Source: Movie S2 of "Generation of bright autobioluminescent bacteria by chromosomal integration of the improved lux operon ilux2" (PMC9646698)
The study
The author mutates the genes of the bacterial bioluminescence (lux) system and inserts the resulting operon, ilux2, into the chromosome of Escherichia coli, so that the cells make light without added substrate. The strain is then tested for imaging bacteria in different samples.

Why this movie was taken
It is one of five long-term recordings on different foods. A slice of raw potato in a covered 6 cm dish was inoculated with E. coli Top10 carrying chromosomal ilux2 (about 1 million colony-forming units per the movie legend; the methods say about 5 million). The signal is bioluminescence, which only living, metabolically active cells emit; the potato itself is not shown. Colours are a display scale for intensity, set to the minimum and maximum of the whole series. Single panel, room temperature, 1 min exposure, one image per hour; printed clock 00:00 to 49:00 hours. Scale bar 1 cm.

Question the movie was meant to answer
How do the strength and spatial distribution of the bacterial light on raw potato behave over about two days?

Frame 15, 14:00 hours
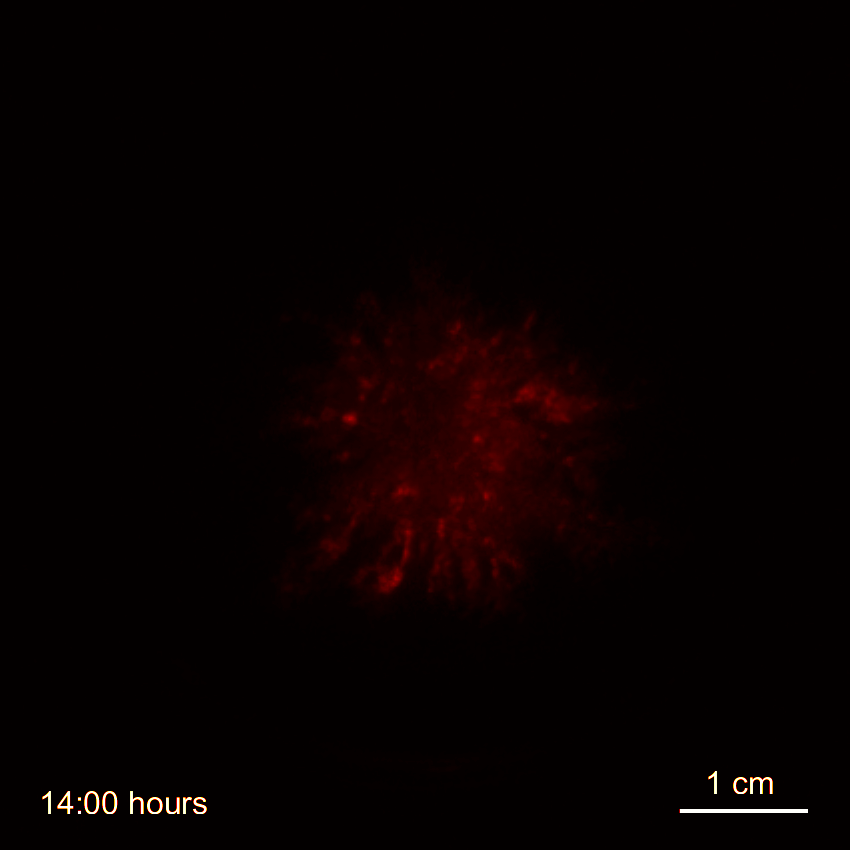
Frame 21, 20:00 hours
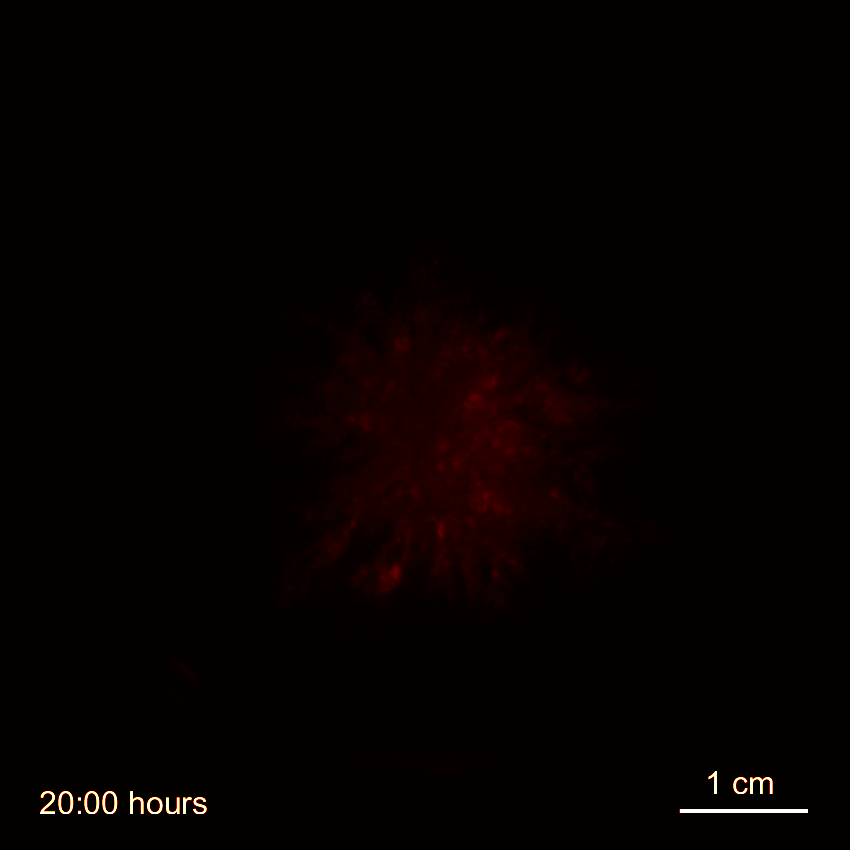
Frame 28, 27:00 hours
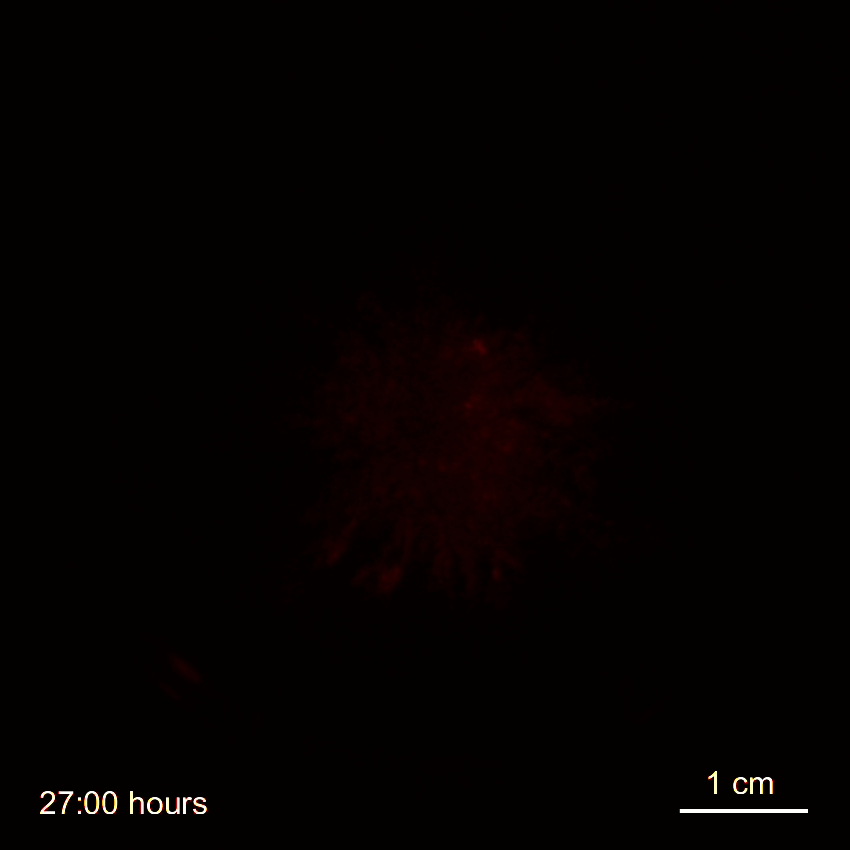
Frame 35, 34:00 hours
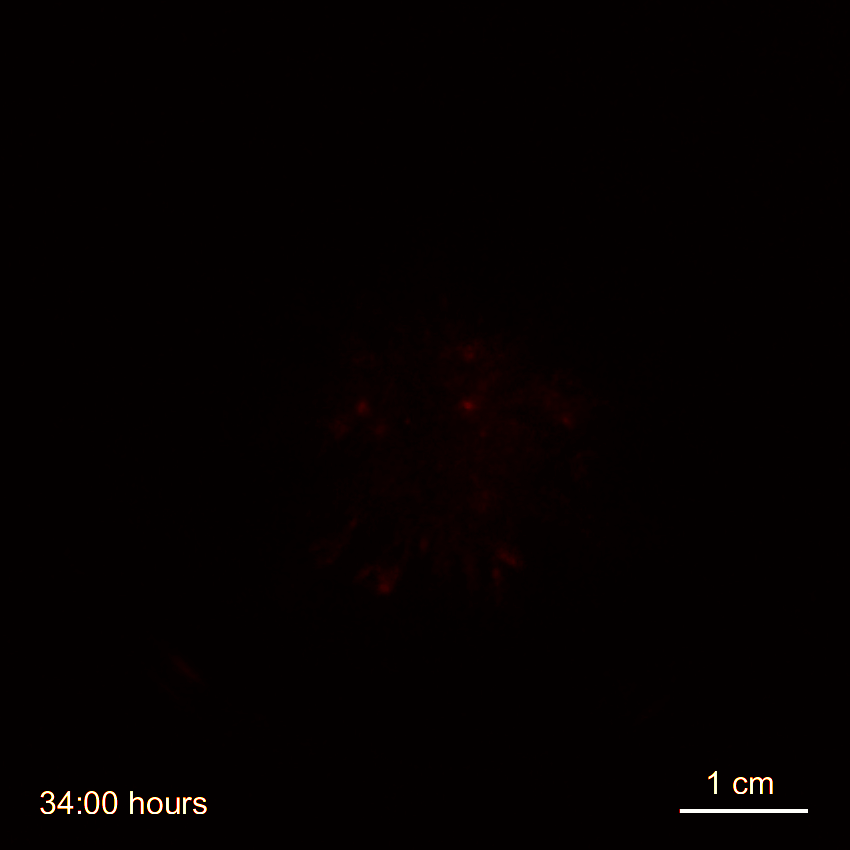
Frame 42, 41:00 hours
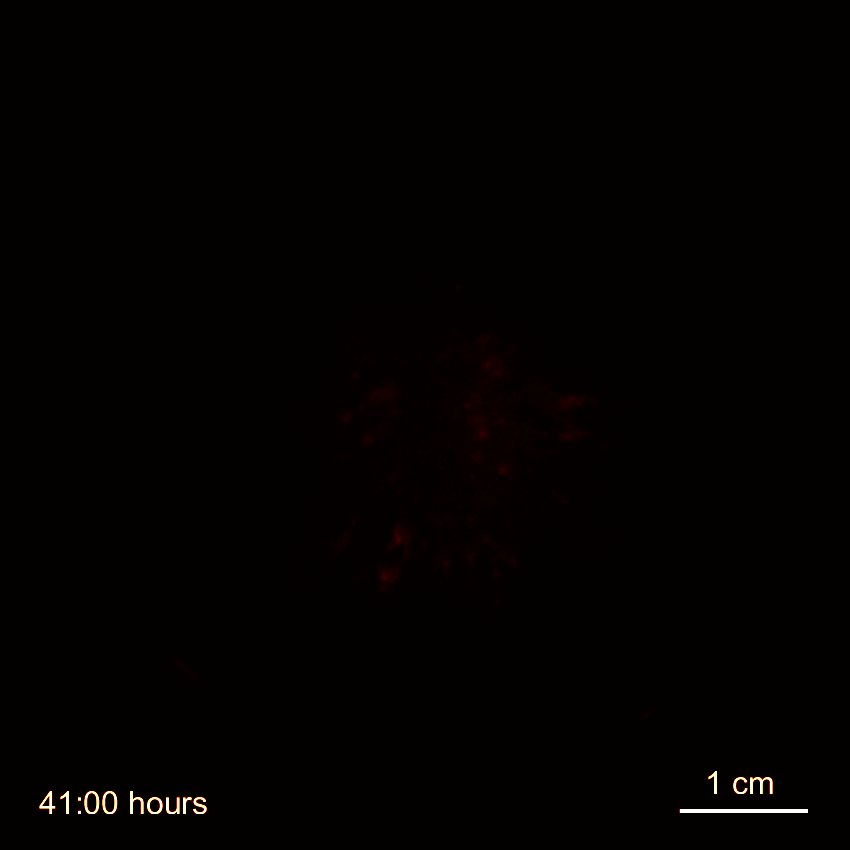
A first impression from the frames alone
Light at the dish edge appears late, while the patch fades, so simple scattered light does not explain it. Seen: a faint doubled streak becomes visible around 18:00-19:00, is clear at 21:00-27:00 and is still faintly present at 41:00. I cannot see it at 07:00-10:00, when the patch was many times brighter. Established: light scattered or reflected by a fixed surface should scale with its source, so it should have been strongest near 08:00. Inference: this weakens my earlier reading of scattered light. A small group of E. coli in sap, inoculum liquid or condensate at the dish edge may have grown on a delayed schedule, with the doubling being its reflection in the wall. The alternative is new condensation or a shift of the slice that redirects patch light. If it is a satellite population, bacteria left the potato without visible surface migration, and poorer medium or lower density gave a later peak.

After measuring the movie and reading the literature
Late edge light suggests hidden bacteria beside slices
In both movies of loose vegetable slices, light at the dish wall appears hours after the visible bacterial patch has peaked, so it is not scattered patch light and probably marks separate late-brightening bacteria on or next to the hidden side of the slice, although their exact place was not imaged.

What cannot be tested here comes first: no frame shows the side of a slice, no uninoculated slice is shown, and nothing was masked or plated. The source's position, its identity and the cause of its delay are inferred.

What is seen is firm. In 4 of 4 edge features measured, three on potato and one on cucumber, light at the dish wall rises after the visible patch has peaked. The potato movie carries its own control: around 08:00 a thin ring on the wall follows the patch, as ordinary reflection should. At that hour the future streak is like its mirror position (404 vs 350); it separates from 11-13 h and reads 8,129 vs 232 at 25 h. Its ratio to the patch rises 119-fold. The reader missed an arc at the bottom, peaking at 18 h, and a lower-right streak, highest at 48 h. One patch seen through changing condensate does not readily give three schedules, and the slice did not move.

Cucumber, the only other loose slice, repeats it: patch 5 h, wall streak 25 h. I saw none in three filled dishes, though two had short exposures.

Where is the source? The doublet is one source seen twice (r=0.995). In 3 of 4 cases the slice margin glows on the wall feature's schedule (r=0.91, 0.95, 0.97). Cucumber is clearest: the glow faces the streak (83.6 vs 83.8 degrees), is brightest just inside the slice edge and is nearly absent in the gap. This favours bacteria on the flank or underside, or in liquid touching the slice.

Three results speak against a simple version. The lower-right streak has no slice partner; a faint blob in the gap follows it instead (r=0.88). The left glow is strongest in match 25-40 degrees away from its streak, and distant margin sectors reach r=0.85. The glow-to-streak ratio drifts at the end. A wall population therefore remains possible, most of all at lower right. The reader's independent population is supported; its residence at the wall is neither required nor excluded.

The paper describes only the visible patches. Fig. 8 faintly shows the wall light at 18-24 h on cucumber and 24 h on potato, without comment. The nearest paper opened images E. coli on cut cucumber for three hours and reports internalization and exudate, not a late peak. Seepage around a wet slice is unsurprising, so interest is moderate. A side view, a masked patch or plating the underside would decide.

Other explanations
1. Satellite population at or on the dish wall in sap or condensate (first reader), about 25%. For: independent timing, fixed place; for the lower-right streak, no slice partner and a companion blob in the gap. Against: deep cucumber glow with its maximum at the slice edge. Not excluded; both kinds may coexist.
2. Fixed scatter or reflection of the visible patch, <2%. It is real as the 08:00 ring, but ratios rise 20-612x on potato.
3. New condensation or a slice shift redirecting patch light, about 5%. Against: shift <=0.5 px; best patch block r=0.77, at the lower-left margin; hourly changes of the lower-left flare unrelated (r=0.02); three schedules on potato and a repeat in cucumber. Local condensation was not imaged.
4. Light not from E. coli, about 3%. No uninoculated slice; plant ultraweak emission should be far fainter (established knowledge).
5. Display or compression artefact, <1%: gradual over 30 frames.

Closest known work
PMC8169731 (opened, passages) is the nearest: bioluminescent E. coli on cut cucumber, with internalization and exudate said to sustain the bacteria. Same: cut vegetable, lux imaging, bacteria beyond the visible face. Different: contaminated knife, up to 180 min, signal falls. Left as new: late peaks at the slice or dish edge after the visible patch fades, seen in 2 of 2 loose-slice movies.
PMC9646698 (opened): same data; describes the surface patch only.
PMC8761306 (opened, passages): lux imaging of Ralstonia in plants with late loss of light; not this.
Searches found no report of the phenomenon; these match titles and abstracts only.

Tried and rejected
Rejected: streak scaling with patch (20-612x), one flare as source (r=0.02), slice shift (<=0.5 px), two separate emitters for the doublet (r=0.995). Came out against my reading: no slice partner for the lower-right streak; left glow offset 25-40 deg and weakly specific by correlation; glow/streak ratio drifting at start and end. Uninformative: sector asymmetry in S3/S4 (off-centre mask); unmixing inside the bright patch; whole-margin azimuth of the left component (128.5 deg, resultant only 0.10), so not used. The upper-right background rises with the left streak; cause unknown.

